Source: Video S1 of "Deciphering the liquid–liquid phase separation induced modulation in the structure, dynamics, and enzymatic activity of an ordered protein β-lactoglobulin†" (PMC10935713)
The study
The authors incubate purified β-lactoglobulin, a folded globular protein, with the crowding polymer PEG8000 and examine the physical state, structure and enzymatic activity of the protein in the droplets that appear. There are no cells; everything is in vitro.

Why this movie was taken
It is a fluorescence recovery after photobleaching (FRAP) experiment on a droplet. The sample is 50 µM β-lactoglobulin in 10% w/v PEG8000, prepared at 37 °C and pH 7.4, with about 5% of the protein labelled with the coumarin dye CPM. The single channel, shown in cyan, is CPM fluorescence (405 nm excitation) and reports labelled protein. Confocal microscope, 63x oil objective. A round region inside the droplet is bleached by a brief laser exposure (about 2 s), then imaging continues. The methods give one image every 1.6 s; no clock is printed, and the bleaching frame is not stated. Scale bar 5 µm.

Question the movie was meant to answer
How does fluorescence in the bleached region and in the rest of the droplet behave over time after bleaching, and what does this say about protein mobility inside it?

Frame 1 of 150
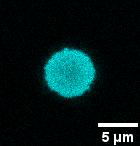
Β-Lactoglobulin has separated here into a protein-rich droplet about 6 µm across, surrounded by a PEG-rich phase so poor in labelled protein that it is almost dark. PEG8000 probably drives this by excluding volume and competing for water, so that weak contacts between the folded proteins win over mixing. The nearly circular outline fits a liquid whose interfacial tension minimises its surface, although a gel that set after rounding up would look the same, so shape alone cannot establish fluidity.

CPM reports only the labelled 5% of the protein, and is a maleimide dye that fluoresces after reacting with a thiol, presumably the protein's single free cysteine. Bleaching destroys dye without removing protein. Refilling of the bleached region therefore requires unbleached molecules to move in, mostly from the rest of the droplet, which should dim as it shares a finite pool.

Labelled protein now fills the whole droplet, with no sharply bounded bleached spot, so this is probably the pre-bleach state. The centre is modestly dimmer than the periphery. This could reflect uneven protein or dye environment, or earlier light exposure; since the bleaching frame is not given, a shallow or partly recovered bleach is not excluded.

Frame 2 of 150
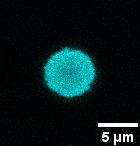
The droplet did not visibly change over this interval, about 1.6 s at the stated imaging rate. Labelled β-lactoglobulin still fills it to the same outline, the surrounding PEG-rich phase stays nearly dark, and no bleached spot has appeared. The fine speckle differs between the two images, but this is detector noise rather than protein moving.

The dimmer centre persists, so it is a real feature of the signal and not a chance fluctuation. It neither fills in nor deepens detectably, which gives no sign of a fast recovery under way and fits a pre-bleach baseline slightly better. One interval is too short to exclude a shallow, slowly recovering bleach, though. An unchanging profile also says nothing yet about mobility: proteins could be exchanging places rapidly within the droplet and, with labelled molecules moving equally in all directions, the average fluorescence would look the same.

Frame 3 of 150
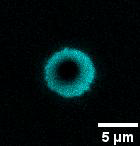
The laser has now destroyed the CPM dye in the droplet core, leaving a nearly black disc about 2.5-3 µm across inside a ring of still-fluorescent β-lactoglobulin. The first two images were therefore the pre-bleach baseline, and their dimmer centre was probably not a recovering bleach. The droplet keeps its size and outline, as expected if the core protein is still there but no longer visible.

The core's darkness while the ring stays bright already limits mobility. Free β-lactoglobulin in water would cross this distance in tens of milliseconds and blur the spot during the roughly 2 s bleach. Here exchange must be much slower, probably because of crowding and protein-protein contacts.

The damage reaches well beyond the core. The spot sits about 0.4 µm off centre, and the outer ring has lost about a quarter of its signal: roughly a third on the side nearer the spot, but only 15% on the far side. In all, this optical section loses about 43% of its fluorescence. Stray light from the bleaching beam could cause the outer loss, as could bleached protein diffusing outward during the exposure; one post-bleach image cannot separate them. If the remaining labelled protein simply shares itself out within the section, every part should settle near 60% of its original brightness.

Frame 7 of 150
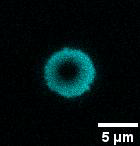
Unbleached β-lactoglobulin is starting to move from the ring into the bleached core, so at least some of the protein in this droplet is mobile. Over about 6 s the dark disc narrows progressively and its border becomes more gradual, while the very centre is only marginally less dark. This edge-first filling is what diffusion predicts, because molecules next to the boundary arrive first.

The ring pays for it. Its signal falls from about 76% to 71-72% of the original, and the loss outside about 1.75 µm from the spot's centre matches the gain inside to within a few percent, so the section's total stays constant. Spontaneous recovery of the CPM dye would brighten the core without emptying the ring, and supply from the PEG-rich phase would have to enter through the droplet's rim. Exchange within the droplet explains both changes.

The boundary has softened by only a few tenths of a micrometre, which suggests a diffusion coefficient very roughly around 0.01 µm²/s, thousands of times below that of the free protein in water. If so, diffusion during the bleach was short-range, and stray light probably contributed most of the wider dimming of the ring. Whether all the protein is mobile remains open.

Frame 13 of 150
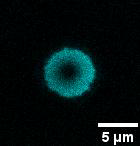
Unbleached β-lactoglobulin keeps spreading inward from the ring, and bleached protein is presumably moving out in exchange. Over these roughly 10 s the dark disc shrinks further and the gradient between ring and core broadens, while the middle is only faintly brighter, at about 7% of its original signal. The droplet keeps its outline, so the proteins are probably swapping places without net flow.

The lag at the centre does not yet imply an immobile fraction. With a diffusion coefficient near 0.01 µm²/s, molecules would spread about 0.8 µm in the roughly 16 s since bleaching, still short of the core's 1.3-1.5 µm radius, so only a few percent recovery is expected there. The earlier estimate therefore holds, as an order of magnitude.

The outer ring dims as the core fills, from about 71-72% to 68% of its original signal, while the section's total stays near 57%. A loss that redistributes but does not change the total is sharing of a finite pool, and it leaves little room for dye destroyed by imaging. The mixing is already reaching the rim, because the ring is only about as wide as the distance molecules have spread.

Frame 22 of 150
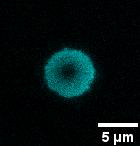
Exchange between ring and core has now reached the middle of the droplet: the centre is still its darkest part, but is dim rather than nearly black, and the dark zone has lost any distinct edge. Labelled β-lactoglobulin forms a smooth slope from centre to periphery. The change over these roughly 14 s is gradual, as expected from many small random displacements.

This late arrival tests the earlier estimate. With a diffusion coefficient of 0.01-0.013 µm²/s, spreading from the first bleached profile should bring the centre to about 15% of its original signal by 30 s after bleaching. It has reached about 16%, so slow diffusion alone still explains the dark centre, without needing an immobile fraction.

The ring falls further, from about 68% to 64% of its original signal, while the section's total is unchanged. Imaging is therefore destroying little dye, and the ring's loss is unbleached protein passing to the core. In other condensates a fall in the unbleached part that mirrors recovery in the bleached part marks preferential mixing inside the droplet, with little exchange across its surface (PMC9758202).

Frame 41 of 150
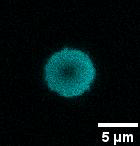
Labelled β-lactoglobulin continues to mix between ring and core, and the middle of the droplet is now clearly refilling. Over these roughly 30 s the centre brightens gradually, with no sudden step, from about 16% to 29% of its original signal, or 37% of the ring's present signal. The slope toward the periphery becomes shallower, which lowers the net inward flow of unbleached molecules even though each protein moves as fast as before.

Because the bleach removed over 40% of the section's fluorescence, the shared level should be near 60%, not the original brightness. The centre is therefore about halfway to that level after 60 s, as a diffusion coefficient of 0.01-0.013 µm²/s predicts. A substantial share of the core protein must be mobile, which argues against a fully arrested gel, but the plateau that would reveal an immobile fraction is still ahead.

The ring continues to give up protein, but more slowly, from about 64% to 63%. Most of that loss comes from the side farther from the spot, where more unbleached protein was left. The section's total has begun to rise by about one percentage point, so the core gains slightly more than the ring loses.

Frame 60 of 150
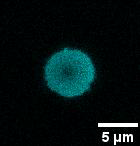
Unbleached β-lactoglobulin is still entering the core, but the net exchange is slowing. Over these roughly 30 s the dark zone becomes smaller and shallower, and the centre rises from about 29% to 40% of its original signal, or half of the ring's, a slightly smaller gain than over the previous 30 s. Slowing is expected even when all the protein is mobile, because the difference in unbleached protein that drives net flow is being used up.

A single slow population, diffusing at 0.01-0.013 µm²/s in a closed droplet, predicts close to this, so it still suffices. With a shared level near 60%, the centre is now about two thirds of the way there. Since the centre was about 20% dimmer than the ring before bleaching, comparison with the ring understates its recovery.

The ring hardly falls, from about 63% to 62%, and its side nearer the spot has stopped falling, because it now receives protein from the far side as well as losing it to the core. The section's total rises slightly, to nearly 60%. The extra signal may be unbleached protein arriving from planes above and below, uptake from the PEG-rich phase, or partial dye recovery; one optical section cannot tell these apart.

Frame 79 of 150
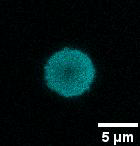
Unbleached β-lactoglobulin is still gaining in the core, but at about half the previous rate, as the difference between core and ring runs down. Over these roughly 30 s the centre rises from about 40% to 46% of its original signal, which is 60% of the ring's. The ring drops by less than one percentage point, the section's total stays close to 60%, and the outline stays the same. No second wave of filling or dimming appears.

The centre is now about three quarters of the way to the shared level near 60%, so exchange is not yet balanced. Slow diffusion predicts this: across a closed droplet of 3 µm radius, differences between centre and rim should decay with a time constant of about 50-60 s. The remaining dimness has three possible sources: incomplete mixing, the centre's lower signal before bleaching, and a minority of immobile protein. The first should keep fading over the next minute or two; the other two would remain, so even full mixing need not give a flat profile.

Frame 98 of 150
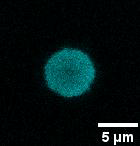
Net exchange of labelled β-lactoglobulin between core and ring is running down, though the core still gains. Over these roughly 30 s the centre rises from about 46% to 51-52% of its original signal and the ring slips to about 61%, while the section's total holds steady. The centre remains the dimmest part, at about 68% of the ring's signal, and the dark zone is shallower and more diffuse than before. Individual proteins probably keep moving as fast as ever, but unbleached molecules now leave the core almost as often as they enter.

Before bleaching the centre already had only about 80% of the ring's signal. Measured against that profile, it has recovered to about 85% of full evenness, close to what diffusion of a single mobile population predicts at 150 s. Incomplete mixing and the original dip therefore account for the remaining dimness; a small immobile fraction is not needed, but is not excluded.

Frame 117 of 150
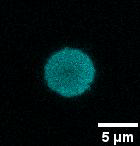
Labelled β-lactoglobulin is close to evenly mixed between core and ring, and molecular exchange now yields only a small net gain. Over these roughly 30 s the centre rises from about 51-52% to 55-56% of its original signal, while the ring slips by less than one percentage point, to about 60%. The change is small beside the noise of a single image but clear when neighbouring images are averaged. The centre is still the dimmest part, at about 74% of the ring's signal.

This near-plateau does not show that movement has stopped, only that the differences driving net flow are nearly gone. Relative to the pre-bleach profile the centre has regained 92-95% of evenness, so the remaining shallow dip is mostly the one present before bleaching. An immobile fraction in the core would leave a similar dip, but it could now be no more than several percent.

The far side of the ring remains brighter than the side nearer the original spot. Evening this out requires protein to cross the whole droplet, which should take several times longer than filling the core.

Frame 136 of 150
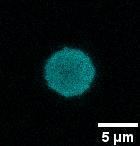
Exchange between core and ring is now nearly balanced: over these roughly 30 s the centre gains only one to two percentage points, to about 57% of its original signal, while the ring stays near 60%. The centre remains slightly dimmer than the ring, at about 76% of its signal, against about 80% before bleaching. Core-ring mixing is thus about 95% complete, little of the remaining dip can be slow diffusion into the core, and any immobile fraction must be no more than a few percent.

Movement has not stopped. The ring on the side away from the spot is still losing signal, from about 64% to 62%, while the side nearer the spot holds at 57-58%. Unbleached β-lactoglobulin is still drifting across the droplet to even out the off-centre bleach, which for a 3 µm radius and this diffusion coefficient should take about 200 s or more.

The section's total does not fade, so imaging is destroying little CPM. The behaviour fits a very viscous droplet in which most protein moves, slowly.

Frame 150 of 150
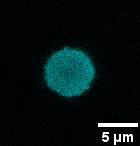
The droplet shows almost no net change over these last roughly 22 s: unbleached β-lactoglobulin has spread through it, and core and ring have converged on about 58% and 60% of their original signal. The centre-to-ring profile is within a few percent of its pre-bleach shape, so the shallow dip is mostly the one present before bleaching. A slight excess on the side away from the spot shows that mixing across the whole droplet is not quite finished.

Over the whole movie, the core refilled from the ring inward over minutes while the ring lost signal in step. One population diffusing at about 0.012 µm²/s, with no more than a few percent immobile, reproduces most of this. That is several thousand times slower than the roughly 96 µm²/s of free β-lactoglobulin in dilute solution (PMC9409276).

A small bump on the rim keeps its place, and so does the rest of the slightly lumpy outline. A simple liquid this viscous should probably smooth such features within seconds: other protein condensates with viscosities near 10 Pa·s fuse and round up in about 2 s at this size (PMC8514506). The rim may be pinned to the glass or carry attached smaller droplets; some elastic, gel-like character is also possible. FRAP reports molecular exchange, not shape relaxation, and cannot decide this.

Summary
Β-Lactoglobulin forms a protein-rich droplet about 6 µm across in a nearly dark PEG-rich phase. PEG probably drives this by excluding volume and competing for water. Labelled protein filled the droplet in frames 1-2. By frame 3 the laser had destroyed CPM in a core about 2.5-3 µm wide, slightly off centre, and dimmed the outer ring by about a quarter; the section lost about 43% of its fluorescence, presumably without losing protein.

Unbleached protein then entered from the ring. Over the first 6 s (frame 7) the edge of the dark core moved inward and the ring dimmed by a matching amount. The centre regained about 16% of its original signal by 30 s, 29% by 60 s (frame 41), 40% by 90 s and 51-52% by 150 s (frame 98), ending near 58%. The ring fell from 76% to 64% by 30 s and to 60% by the end. Diffusion near 0.012 µm²/s explains most of this, several thousand times slower than in water, probably because of crowding and protein-protein contacts. The outline hardly changed, so molecules exchanged without visible flow or growth. Times assume 1.6 s per frame.

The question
The movie answers this well for one droplet. The bleached core recovers slowly, from its edge inward, and the rest of the droplet dims in step until both reach about 60% of their original brightness. For the first 30 s the core's gain equals the ring's loss and the section's total stays constant, so unbleached protein is moving within the droplet, not being replaced from outside, and imaging destroys little dye. Other condensates show the same mirror-image pattern when internal mixing dominates (PMC9758202).

Relative to its pre-bleach profile the core ends within a few percent of the ring, so nearly all the protein is mobile on a scale of minutes, and any immobile fraction is no more than a few percent. The droplet is very viscous but not arrested. The failure to return to 100% reflects the dye destroyed, not immobility. The diffusion coefficient comes from one flat section and one droplet; a three-dimensional bleach profile and more droplets would firm it up.

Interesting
The centre was about 20% dimmer than the outer ring before bleaching (frames 1-2), and a similar dip returned. The dip is clear; its cause is not. Protein may be less concentrated there, CPM may be quenched, or the optics may reduce signal. Z-stacks, another dye and label-free concentration mapping would distinguish these.

The droplet's slightly lumpy outline, including a small bump on the rim, stays the same from first to last while its protein mixes. The irregularities are only about 0.1 µm, close to the resolution limit, but reproducible. They could reflect pinning to glass, attached droplets, or a partly elastic, gel-like interface. Fusion assays, passivated glass and microrheology would test this.

The section's total rises from about 57% to 60% between roughly 40 and 110 s, then stays level. The rise is small but well above noise. It could be unbleached protein arriving from other planes, slow uptake from the PEG-rich phase, or partial dye recovery. Beyond this small rise there is no sign of net resupply. Bleaching whole droplets, with an unbleached neighbour as control, would separate these.

